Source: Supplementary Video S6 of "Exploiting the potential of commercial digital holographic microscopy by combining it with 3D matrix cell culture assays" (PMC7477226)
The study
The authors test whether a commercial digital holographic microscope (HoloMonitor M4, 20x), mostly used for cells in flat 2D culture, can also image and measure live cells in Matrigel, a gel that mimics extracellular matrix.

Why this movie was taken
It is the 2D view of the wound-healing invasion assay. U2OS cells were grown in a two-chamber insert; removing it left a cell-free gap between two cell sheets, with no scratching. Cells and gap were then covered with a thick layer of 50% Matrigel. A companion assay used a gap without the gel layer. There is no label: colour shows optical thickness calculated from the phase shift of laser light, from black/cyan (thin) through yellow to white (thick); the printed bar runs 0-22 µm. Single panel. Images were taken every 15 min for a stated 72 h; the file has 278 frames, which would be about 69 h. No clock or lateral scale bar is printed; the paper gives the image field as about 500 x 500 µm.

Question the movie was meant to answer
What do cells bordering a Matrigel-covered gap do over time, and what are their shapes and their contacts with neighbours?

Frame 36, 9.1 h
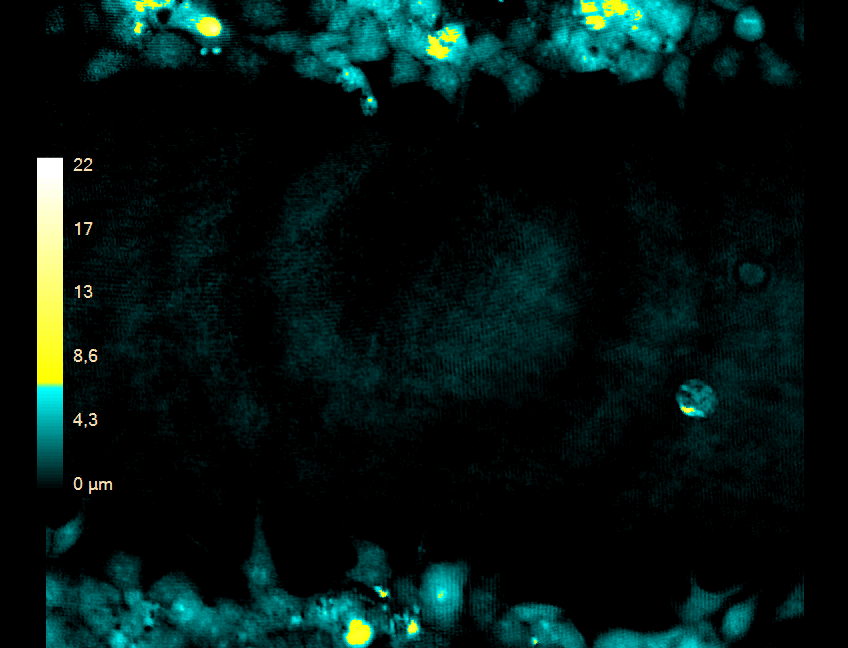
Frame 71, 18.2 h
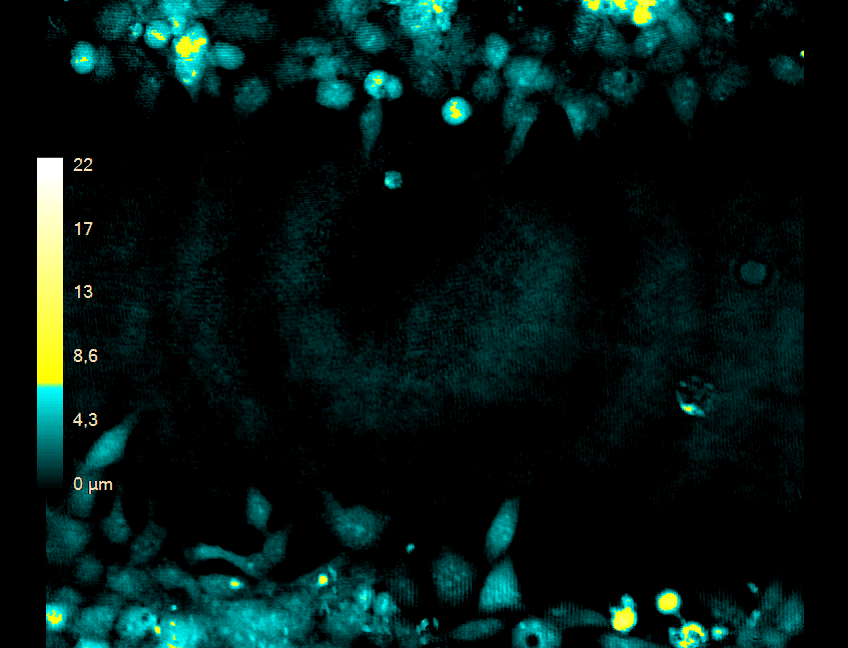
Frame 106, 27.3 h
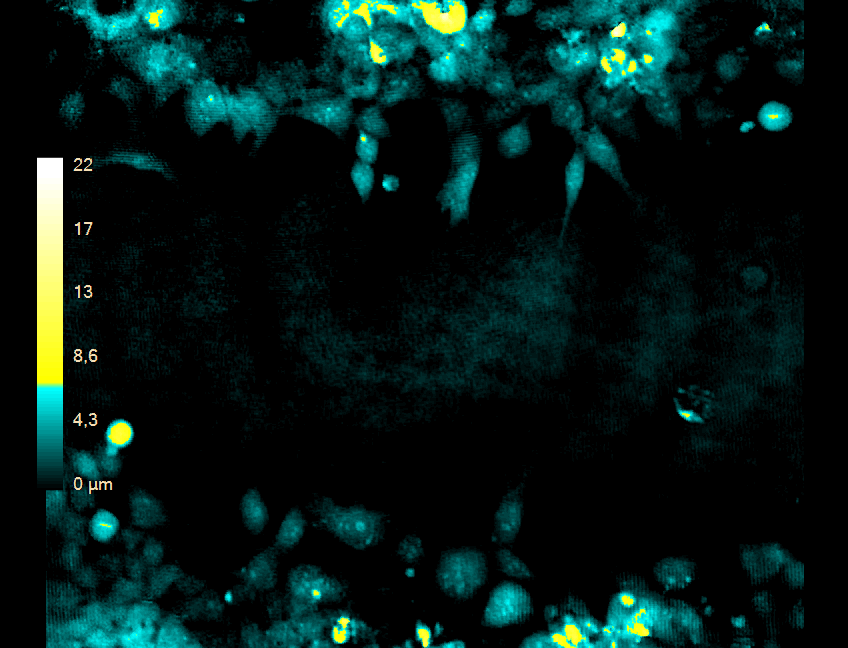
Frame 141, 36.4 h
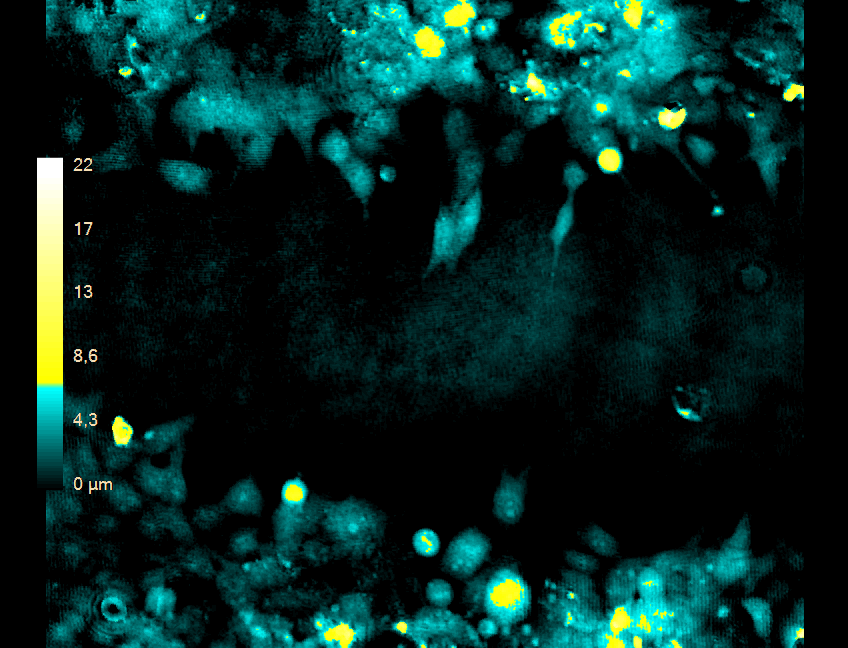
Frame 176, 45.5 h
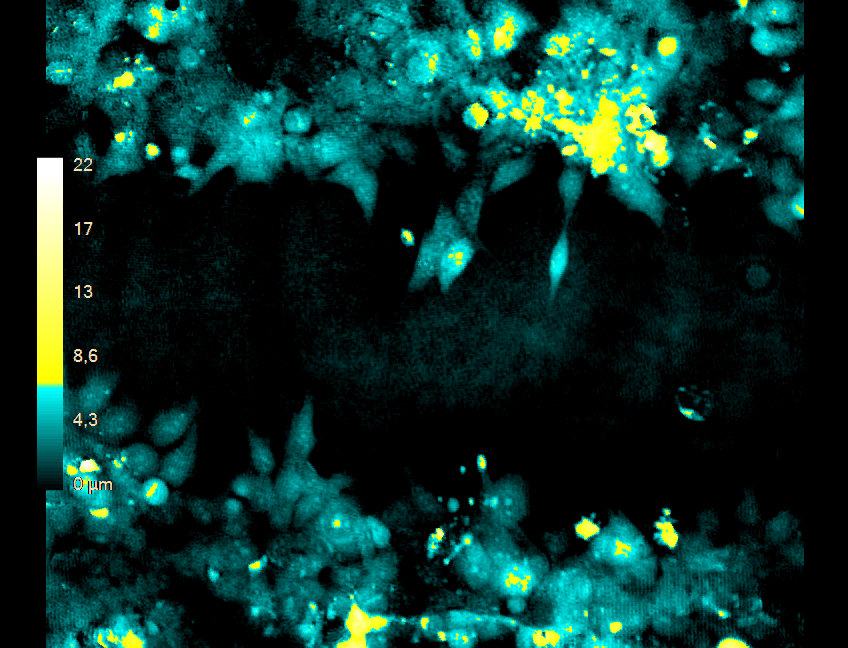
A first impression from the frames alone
Grainy bodies repeatedly ride at stalk tips into the gap faster than leaders advance. Seen: a stalk carries a grainy tip forward and leaves it at 10.7 h; a small body moves out on a thread at 34-37 h; the old fragment is moved about 45 µm at 40.3-41.3 h; another body is carried and left at 64.7-66.8 h. The notes estimate about 30 µm/h in three cases, while the narrow leader gains only tens of µm over more than a day. Known: gel should resist cell bodies more than thin processes. Inference: recurrence suggests a real transport behaviour, such as pushing debris, casting off damaged tips or extrusion from dying cells. The high speed also means the gel need not block thin structures.

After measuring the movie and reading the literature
Thin cell arms carry debris into the gap
In one gel-covered gap between two sheets of cancer cells, a small grainy body moved into the gap at the end of a thin cell extension four times, and in the clearest case the body had lain still for about 28 hours before an extension reached it, carried it about 45 µm in just over an hour and left it.

What cannot be tested here comes first: with no label, no inhibitor and one image per 15 min, neither the nature of the bodies nor the force that moves them can be established. No independent movie repeats the full sequence (0 of 4).

What is seen is clear. When a gap between two sheets of U2OS cells is covered with Matrigel, the fronts creep in at about 2.8 µm/h (paper). In this field, four of the four listed episodes are real: a small grainy body, three different bodies in all, travels 44-61 µm into the gap at the end of a thin process in 1.25-2 h, about 30-35 µm/h at the paper's nominal field size. Three of the four are left there.

The third episode carries most weight. The fragment left by the first stayed within a few pixels for about 28 h (114 detections, 3.7 px net). A process from the rim reached it, it moved 67 px in five frames trailing a thinning thread, and it stopped as the thread faded. Drift and self-made tips are both ruled out for this one. In the second, the body lay apart from the rim for over an hour before a thread became visible, though a fainter thread may have been there. In the first, the stalk's cell had just divided and survived, so it was not dying, but tip shedding remains possible. In the fourth, the stalk is beaded and may belong to a dying cell.

So displacement of debris by a living cell's process is well supported once, plausible in two more and doubtful in one. Several results go against the wider reading. Spikes without a body extend at similar speed, about 26-36 µm/h by eye. Most spikes carry nothing. The movie does not show whether the processes run through gel or beneath it, so gel resistance cannot be judged. An automatic search found no parked bodies in S1-S4, but it recovered only one of three known ones in S6, so it says little about dependence on gel. S3 shows only a granule-bearing stalk on a cell that then dies, and contact with a corpse without transport.

The paper does not mention the behaviour; its Fig. 4b shows a deposited body without comment, and Fig. 3 offers only stills. Protrusions that push dead cells are known as 'epithelial arms' in zebrafish, and beaded shedding is known from dying monocytes. What is left is a new setting for a known kind of behaviour, resting on one field.

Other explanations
1) Loose debris drifting in fluid: under 5% for E3 (28 h still, stops again, field drift a few px); about 10% for E2.
2) Protrusion made by a dying cell (beads on a string): about 50% for E4, whose stalk is beaded from frame 238 and turns bright at its base at frames 256-258; about 25% for E2, where a bright, irregular, probably dying cell sits beside the body's origin. Not E3 (body was already there); unlikely for E1 (stalk cell persists). S3 shows a stalked cell that then dies.
3) Shedding of a damaged tip by a living cell: about 30% for E1 only; a grainy flake already beside the dividing cell in frames 34-35 makes pick-up of debris at least as likely.
4) Conveyance along the surface of a process, or failed phagocytic capture: about 20% for E3; not separable from pushing at 15-min intervals.
5) Reconstruction or display artefact: under 2%; bodies persist over many good frames.

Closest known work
Nearest: PMC13522565 (opened by passages). Zebrafish epithelial cells form 'epithelial arms', protrusions that push apoptotic targets, move and disperse them, including targets with no motility of their own. It cites Hoijman et al., Nature 2021 for the original (not found here, not opened). Same: a protrusion displaces a passive body. Different: embryo epithelium with markers and perturbations, tied to shared clearance. Left as new: only the setting, U2OS cells at a Matrigel-covered gap, with bodies left in cell-free space.
PMC4490561 (opened by passages): apoptotic monocytes extend beads-on-a-string protrusions and shed beads. Same: beaded stalk and released body, as in E4. Different: made by the dying cell, in monocytes; not found in the neuronal, squamous and cervical cells tested.
PMC10585809 (abstract only): macrophage filopodia shed tip vesicles; different cell and origin of body.
PMC6689027 (abstract only): filopodia grow when a trap pulls a bead at the tip; external force.

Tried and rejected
Brightest-region tracking of E2 and E3 followed neighbouring cells; replaced by seeded local centroids. Component-based tip finding for the bare spike and narrow leader jumped between cells; bare-tip speeds were read by eye. First drift patch missed its target and was redone. A vertical-stretch correction was dropped because round cells measure nearly round. The parked-body search found 11 candidates in S6, of which one is a known deposit, and missed E3 and E4; the other 10 were not traced to a process, so it is not used as evidence of frequency. Unusual speed of body-bearing stalks was rejected. No full count of spikes with and without bodies.

